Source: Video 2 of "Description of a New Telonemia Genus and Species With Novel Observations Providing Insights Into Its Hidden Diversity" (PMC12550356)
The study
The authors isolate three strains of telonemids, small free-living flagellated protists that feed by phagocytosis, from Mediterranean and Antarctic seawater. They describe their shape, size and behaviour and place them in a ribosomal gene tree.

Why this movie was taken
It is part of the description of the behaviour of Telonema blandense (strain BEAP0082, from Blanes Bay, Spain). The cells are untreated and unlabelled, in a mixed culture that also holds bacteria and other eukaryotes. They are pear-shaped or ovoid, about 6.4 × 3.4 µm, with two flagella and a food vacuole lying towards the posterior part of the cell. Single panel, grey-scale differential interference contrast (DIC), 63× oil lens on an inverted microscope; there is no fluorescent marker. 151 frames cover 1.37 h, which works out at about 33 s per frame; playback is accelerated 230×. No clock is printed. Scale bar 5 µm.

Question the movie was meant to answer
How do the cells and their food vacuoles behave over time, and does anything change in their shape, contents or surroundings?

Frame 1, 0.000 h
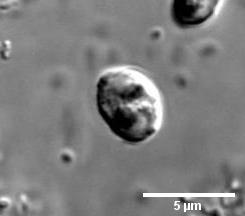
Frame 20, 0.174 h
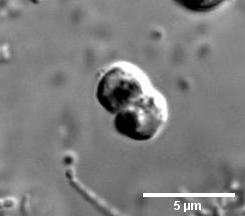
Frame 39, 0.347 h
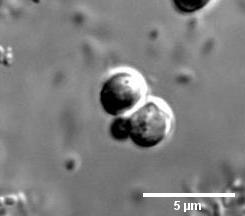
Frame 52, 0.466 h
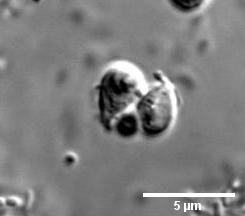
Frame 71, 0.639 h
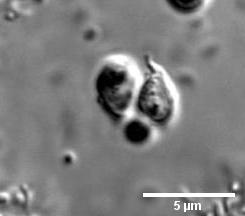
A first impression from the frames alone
A settled telonemid divides by a furrow that cuts mainly from one flank, along a band visible from the first frame. Seen: at 0 h a high-contrast band already separates two dense regions. One flank flattens at 0.110 h, is notched by 0.155 h and cuts in sharply by 0.174 h while the other flank lags. Two rounded bodies with a boundary between them exist by about 0.228-0.26 h. Both persist, become pear-shaped and end apart at 1.370 h. Established: division in related Telonema is described as longitudinal and, in T. papanine, starts at the front (PMC8924772). Inference: this is cytokinesis lasting roughly 8 minutes from clear notch to closed boundary, with contents partitioned well before furrowing. The background describes shape and vacuole behaviour but does not mention division.

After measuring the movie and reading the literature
Dividing telonemid notches one side first
In the one division filmed, a tiny marine flagellate splits in two with a notch that deepens on one side about three to four minutes before the other; the paper already reports and pictures this division but not its one-sidedness.

The limits come first. This is one division of one cell, in one focal plane (1 of 1 division; none seen in the frames viewed of the two other movies). Whether the pattern repeats, where the nuclei are and which end was the front cannot be tested here.

The movie does show a telonemid dividing. For 13 frames it has one smooth, convex outline. A bright boundary runs through its mid part from frames 24-25, and two bodies with rostra part around frames 140-142.

The pinch is unequal in shape. The lower-left notch exceeds 0.28 µm from frame 19-20, the upper-right only from frame 26, at four thresholds; from frames 18 to 24 it is about three to four times deeper. The same measure later finds deep upper-right notches, so shading alone is unlikely.

Other measurements speak against a strong lead. The two sides begin within a frame or two of each other, and at the lowest threshold no lasting lower-left onset was found. The cell also shifts sideways. With that shift fully removed, both edges move inward by similar amounts at frames 19-22; at frames 23-25, with little shift, the lower left has moved about 11 pixels and the upper right about 7-8. The upper-right side partly narrows without notching. I therefore put a real inequality at about 65%, and division at 93%. I had suspected the vacuole later extruded beside the notch of exaggerating it; the edge there hardly bulges beyond its starting outline through frame 24, so this is a small effect.

Two parts of the first reading fail. Furrowing takes about 4-5 minutes, not eight. The early band is a bright patch on the upper-right half, opposite the deeper notch; it roughly foretells the plane but is no visible partition. That the contents were already partitioned is inference.

The front is undecided. The daughters' rostra later point to opposite ends of the plane, as in Fig. 4g, but the daughters roll first. T. papanine divides from the front.

The source paper reports longitudinal division, links vacuole ejection to it and prints six frames of this movie as Fig. 4h-m. Its passages read do not give the order of the flanks or the timing. One-sided furrows are well known elsewhere. What is left is a small description of one cell; its cause is untested.

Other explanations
1. Two cells already pressed together at the start: 5%. For: band at frame 1; cannibalism known in T. tenere. Against: smooth single outline for 13 frames, no boundary line until frames 24-25, progressive notch.
2. Asymmetry only from DIC shading: 10%. For: saturated halo on the upper right; lower-left onset missed at threshold 15. Against: depth difference holds at four thresholds and the measure finds upper-right notches later.
3. Sideways shift or roll of the cell, with the upper-right flank narrowing smoothly instead of notching: 25%. For: centroid-corrected edge movement is near equal at frames 19-22. Against: at frames 23-25 the shift is near zero and the lower left has still moved further; chord depth does not depend on shift.
4. Bulging vacuole inflating the lower-left notch: 15% as main cause at frames 18-24. For: the dark body sits there and is extruded by frames 38-40. Against: tested in a check, the lobe's edge beside the notch lies from 4.4 px inside to 2.0 px outside the starting outline at frames 18-24, so there is little outward bulge.
5. Front-first longitudinal fission, perhaps seen obliquely, as cause of a real asymmetry: 40%. For: T. papanine. Against: later rostra point to opposite ends of the plane, but the daughters roll first, so this is undecided.
(Rivals 2-5 overlap and do not sum to one.)

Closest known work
Nearest: PMC12550356 (opened; passages, Figs 2, 4, 5): same cell, same division; left as new are only the flank order and a 4-5 min timing, from one cell. PMC8924772 (opened, passages): longitudinal division in several telonemids, 'starting at the front of the cell' in T. papanine, and an extra food vacuole may pass to a daughter; a different species, no furrow timing in the passages read, its video not seen. PMC12013513 (opened, passages): unilateral furrow ingression in the C. elegans zygote, said to occur in numerous instances; same geometry, unrelated cell. PMC9117871 (opened, passages): Trypanosoma brucei, one-way furrow along a preformed fold; no fold is shown here. PMC7349700 and PMC9016623 (abstract openings only): unilateral furrows in multinucleate Dictyostelium. PMC12676123 (opened): telonemid phylogenomics; the passages returned had nothing on division.

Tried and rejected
First edge-position measure along a fixed line failed (baseline SD up to 16 px) and was replaced by the outline-based one in a check (noise 1.4-1.6 px), which weakened the displacement claim and is reported above. Dark-body tracking locked on to the DIC shadow edge; not used. Corner-debris registration was confounded by moving bacteria, so true drift is not separated from cell movement. No duplicated frames: minimum frame difference 5.1, median 7.6 grey levels; the five largest differences fall at frame 98 or later. Flagella at the rim in frames 1-24 were examined to find the front; wrapped flagella do not show where they are rooted. Final outline areas include halos and were not used for volume. By the printed bar the cell is 4.6-4.8 µm long before the notch, shorter than the paper's 5.4-7.4 µm; not explained and not needed for the claim.

